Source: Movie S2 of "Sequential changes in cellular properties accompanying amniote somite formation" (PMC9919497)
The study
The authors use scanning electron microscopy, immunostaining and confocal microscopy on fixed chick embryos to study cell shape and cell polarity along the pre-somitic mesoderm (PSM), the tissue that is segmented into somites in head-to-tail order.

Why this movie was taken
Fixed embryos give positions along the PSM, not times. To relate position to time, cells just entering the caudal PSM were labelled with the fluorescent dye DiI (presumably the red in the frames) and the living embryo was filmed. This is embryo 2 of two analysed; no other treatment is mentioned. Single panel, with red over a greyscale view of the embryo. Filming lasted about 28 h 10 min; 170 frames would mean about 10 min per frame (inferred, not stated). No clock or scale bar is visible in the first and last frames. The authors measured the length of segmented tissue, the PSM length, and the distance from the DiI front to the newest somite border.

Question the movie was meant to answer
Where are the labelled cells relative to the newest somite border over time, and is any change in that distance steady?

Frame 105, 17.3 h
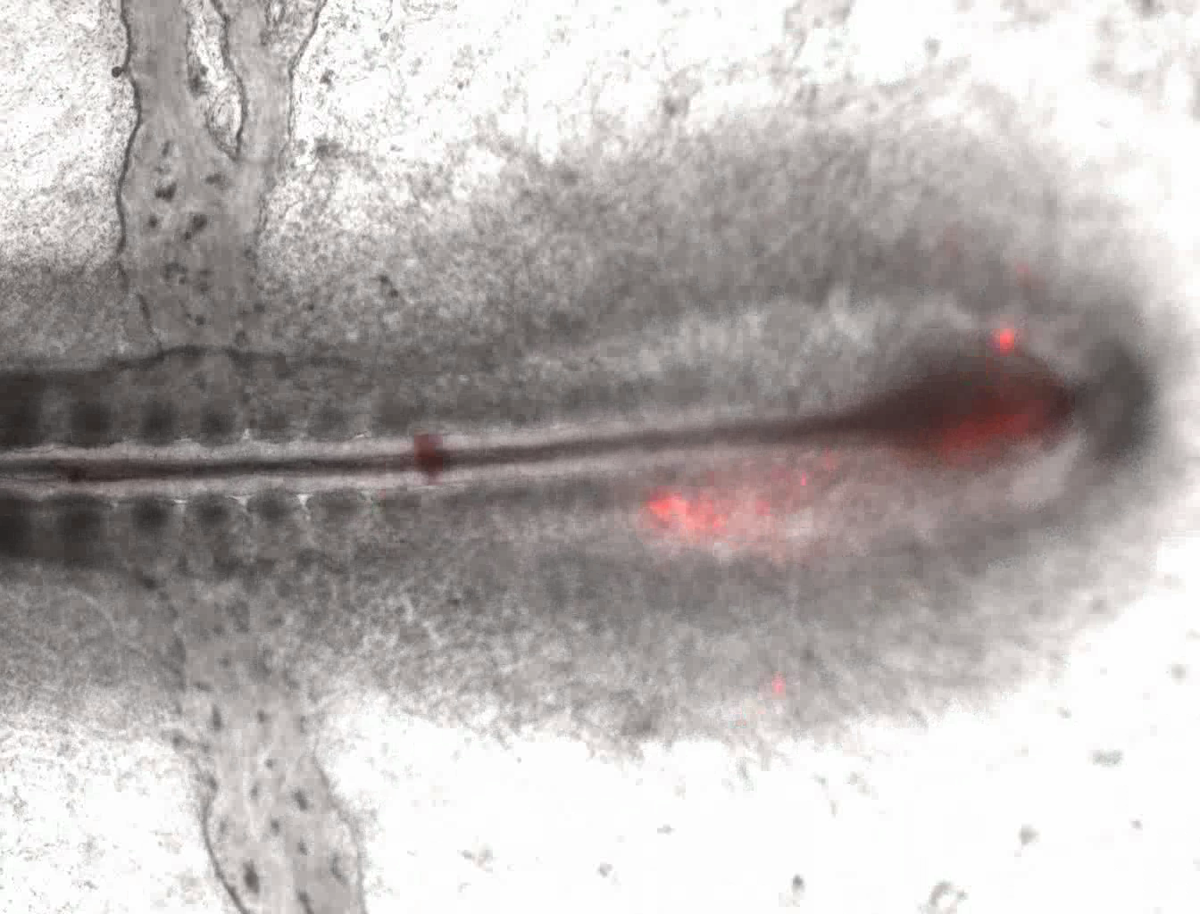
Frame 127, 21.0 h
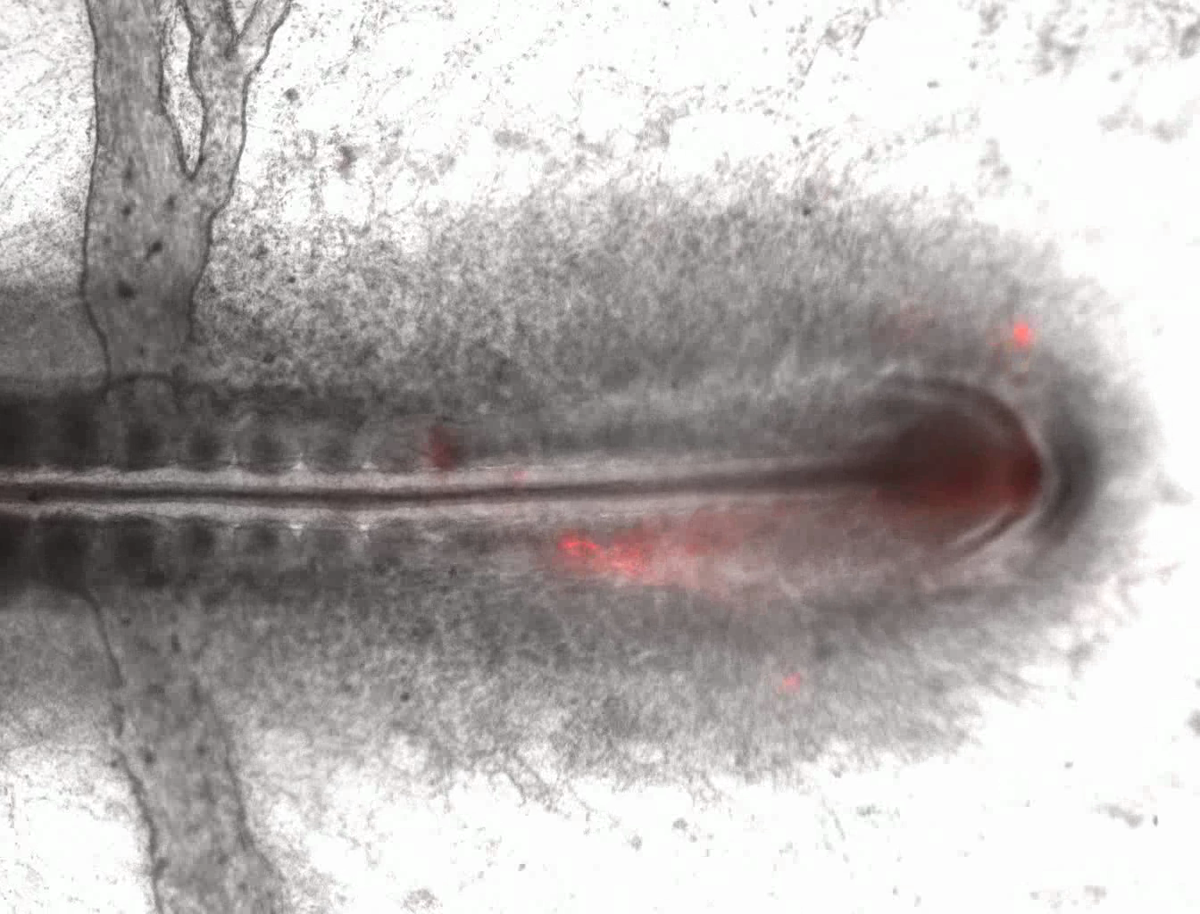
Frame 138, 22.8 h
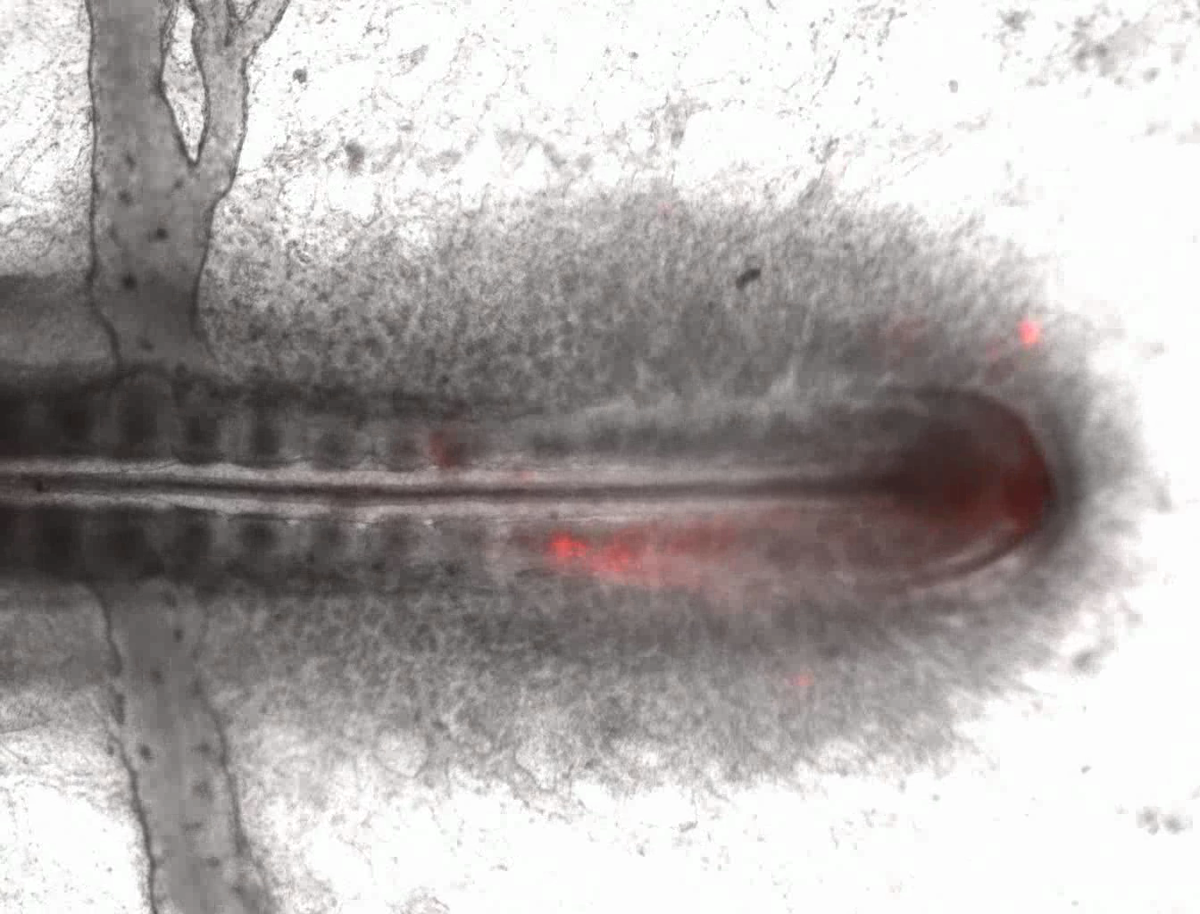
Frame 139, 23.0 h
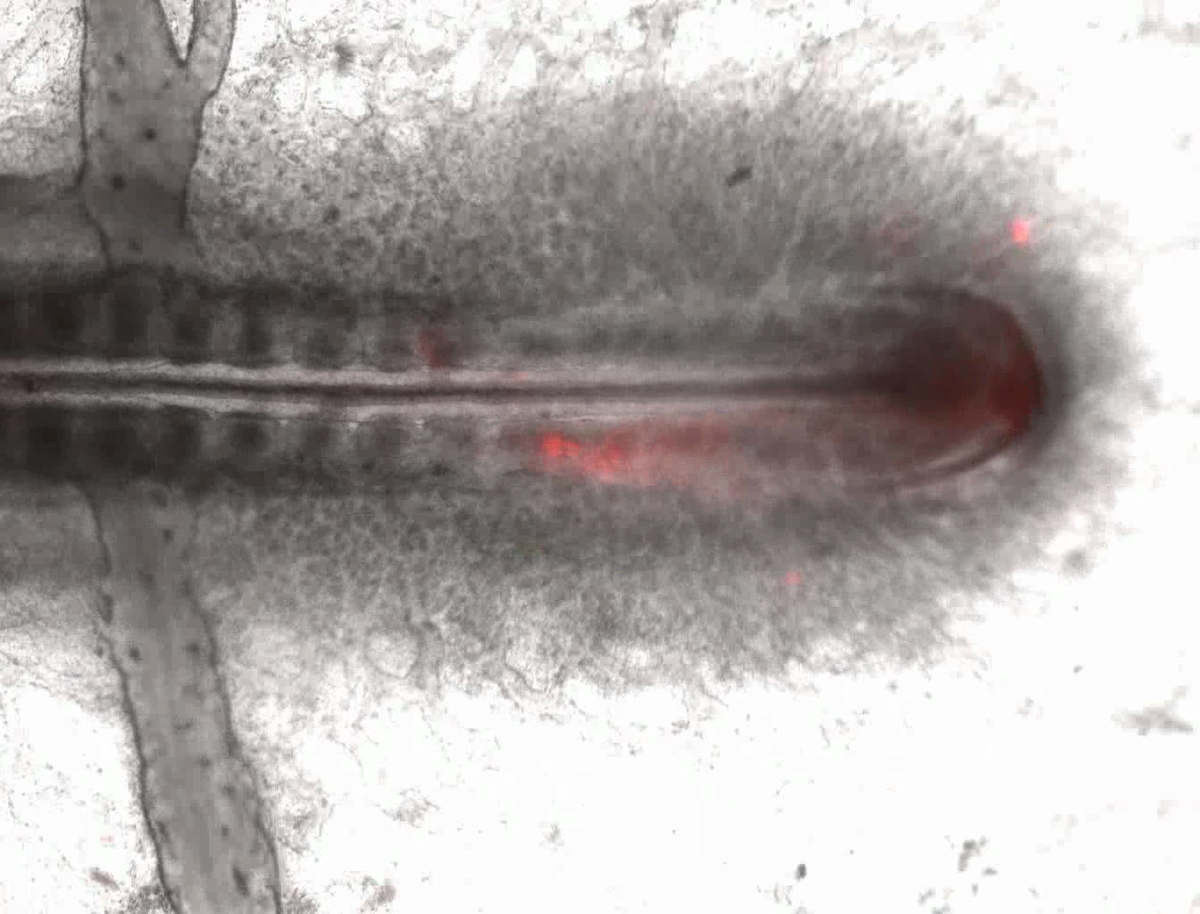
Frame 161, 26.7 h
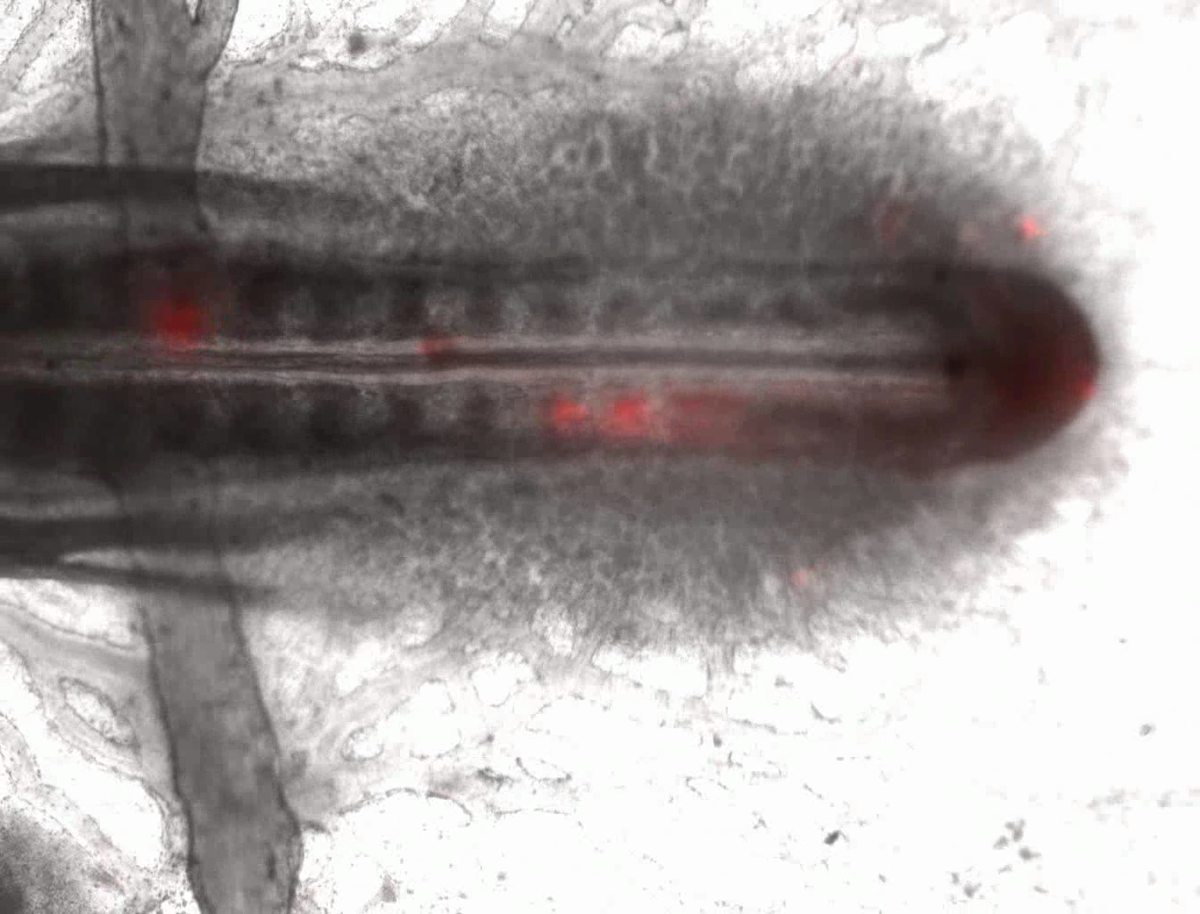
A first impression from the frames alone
Tissue behind the DiI front keeps lengthening while tissue ahead of it shortens. Seen: the distance from DiI front to tail tip rises fairly steadily from about 17.3 h to the end, by roughly a third by eye. The trunk-to-front stretch shortens until about 25 h. Overall trunk-to-tail length can therefore look static while two zones change in opposite ways, which qualifies the summary's statement that stretching faded out by 20 h. Established: caudal PSM is more motile and less dense than head-end PSM in chick. Inference: caudal expansion may compress a condensing anterior PSM.

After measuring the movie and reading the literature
Tail end lengthens; trunk squeeze not shown
In the last 11 hours of filming the tissue behind the front of the dye label lengthened (12% or 36%, depending on what is called the tail tip), while the front came about 7-10% closer to the somites and then went back, which fits ordinary tail growth and does not show that the tail end squeezes the tissue ahead of it.

As a chick embryo grows its tail, tissue is added at the rear while somites are cut off at the front. The first reader saw tissue behind the DiI front lengthen and tissue ahead shorten after 17 h, and suggested that the first compresses the second.

What cannot be settled comes first. The 90 px just ahead of the front, where compression would matter most, could not be tracked: nine settings per side ranged from about -25 to +29%. There are no depth stacks. Mechanism is untested.

The lengthening is present, but its size depends on the tip chosen: +36% to the caudal edge of midline dye, +12% to the outer dark edge. These are separate at first and merge as the tail fold rises. A quarter of the larger gain comes within an hour of a re-positioning.

The shortening is weak. The vessels used as landmark slide tailward by about 36 px. From a tracked somite border, the front comes 7-10% closer by 22.8 h at 3 of 3 thresholds and is back to within 2% by the end, while caudal lengthening continues.

Texture, which does not rely on dye, lengthens in the caudal PSM of embryo 2 in 18 of 18 runs (median +27 and +23%). The 350-550 stretch ahead of the front changes by -2 and 0% at frame 138 and ends +7 and +6%. A synthetic test was recovered within 4 px.

Embryo 1 repeats this only in part. Caudal lengthening is clear on 1 of 2 sides; on the labelled side, tissue ahead lengthens more than the caudal zone. Whether its front approaches the somites depends on the threshold, -8 to +8%.

The source paper's Fig 6g holds the same quantity: PSM length minus border-to-front distance rises from about 710 to 940 um by 22.8 h, then drops to about 835 and ends near 820 (by eye). The rise is therefore not steady to the end by the authors' measure; the drop coincides with the re-positioning at frame 139 and is not in my distances. The text does not describe it.

The biology is known: at these stages elongation slows and the PSM shrinks (PMC4384752), and posterior PSM expands at low density (PMC11466625). Zebrafish PSM compacts as it lengthens (PMC7612712). The plateau in total length does hide uneven growth in one embryo. That caudal growth squeezes the anterior PSM is not supported, though not excluded just ahead of the front.

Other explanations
1. Caudal expansion compresses the anterior PSM (first reader). For: the front approaches the border by 7-10% at 3 of 3 thresholds; some headward-leaning texture at x 430-600, frames 110-128; the zone just ahead of the front is unresolved, so it is not excluded. Against: 350-550 does not shorten beyond -2% median; the distance recovers while caudal lengthening goes on; embryo 1 lengthens or holds ahead of the front (350-550 +11% on both sides). About 12%.

2. Tail-fold geometry alone. For: +36% or +12% by choice of tip; bud darkens and rises; the authors' own front-to-posterior gap drops by about 100 um at about 23 h. Against: 700-850, short of the tip, lengthens in 18 of 18 runs. About 12% as the whole cause; it certainly affects the size.

3. Headward creep or refocus of the label only. For: 37 px of gain within 1 h of the jump at 104/105. Against: growth continues to frame 170 and texture lengthens without using the dye. About 6% alone.

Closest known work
Nearest: PMC4384752 (opened, passages; chick, 2015): elongation slows and the PSM shrinks over these stages as ingression falls while somite formation continues. Differs: no zone-by-zone strain around a label.

PMC11466625 (opened, passages; chick, 2024): low-density posterior PSM expands and drives elongation, with a density gradient along the PSM. Differs: HH7-12, and the stress described acts on axial tissues, not on anterior PSM.

PMC7612712 (opened, passages; zebrafish, 2021): PSM compacts while lengthening, shown with photolabelled stripes. Differs: species, and thinning; it calls for avian tailbud-stage data.

PMC9919497 (opened; source): plots the curves that contain the gap; no local strain.

Left as new: only a rough local strain map of the PSM in one late-stage embryo, with a partial repeat. Benazeraf 2010/2017 and Gomez 2008 were not opened; the first two were searched by title and not found.

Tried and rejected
- Vessels as trunk reference: they slide relative to somites.
- Spot near x=430: nearly fixed in the image while somites pass, so debris. The upper track seeded at x=450 stuck to it and is not used; upper 350-550 may be slightly affected.
- Ridge-following of all borders: two merged; only border index 3 used.
- Texture beyond x=850-950 and in the bud: shrinks or slips (first tracking, lower 900-950 42 px and upper 39 px from 50), attributed to the bud darkening and rising.
- Segments of 50-100 px: unstable between settings. Embryo 1 lower 550-650 read -15% next to +22% in the first run, probably a slip; 550-700 is +1% in the repeat.
- Embryo 1 after frame 174: light and focus change.
- Claim of 0 of 1 front approach in embryo 1: withdrawn, threshold-dependent.
- Pixel reading of the plotted curves: script failed; read by eye.
- Depth correction: impossible without stacks.

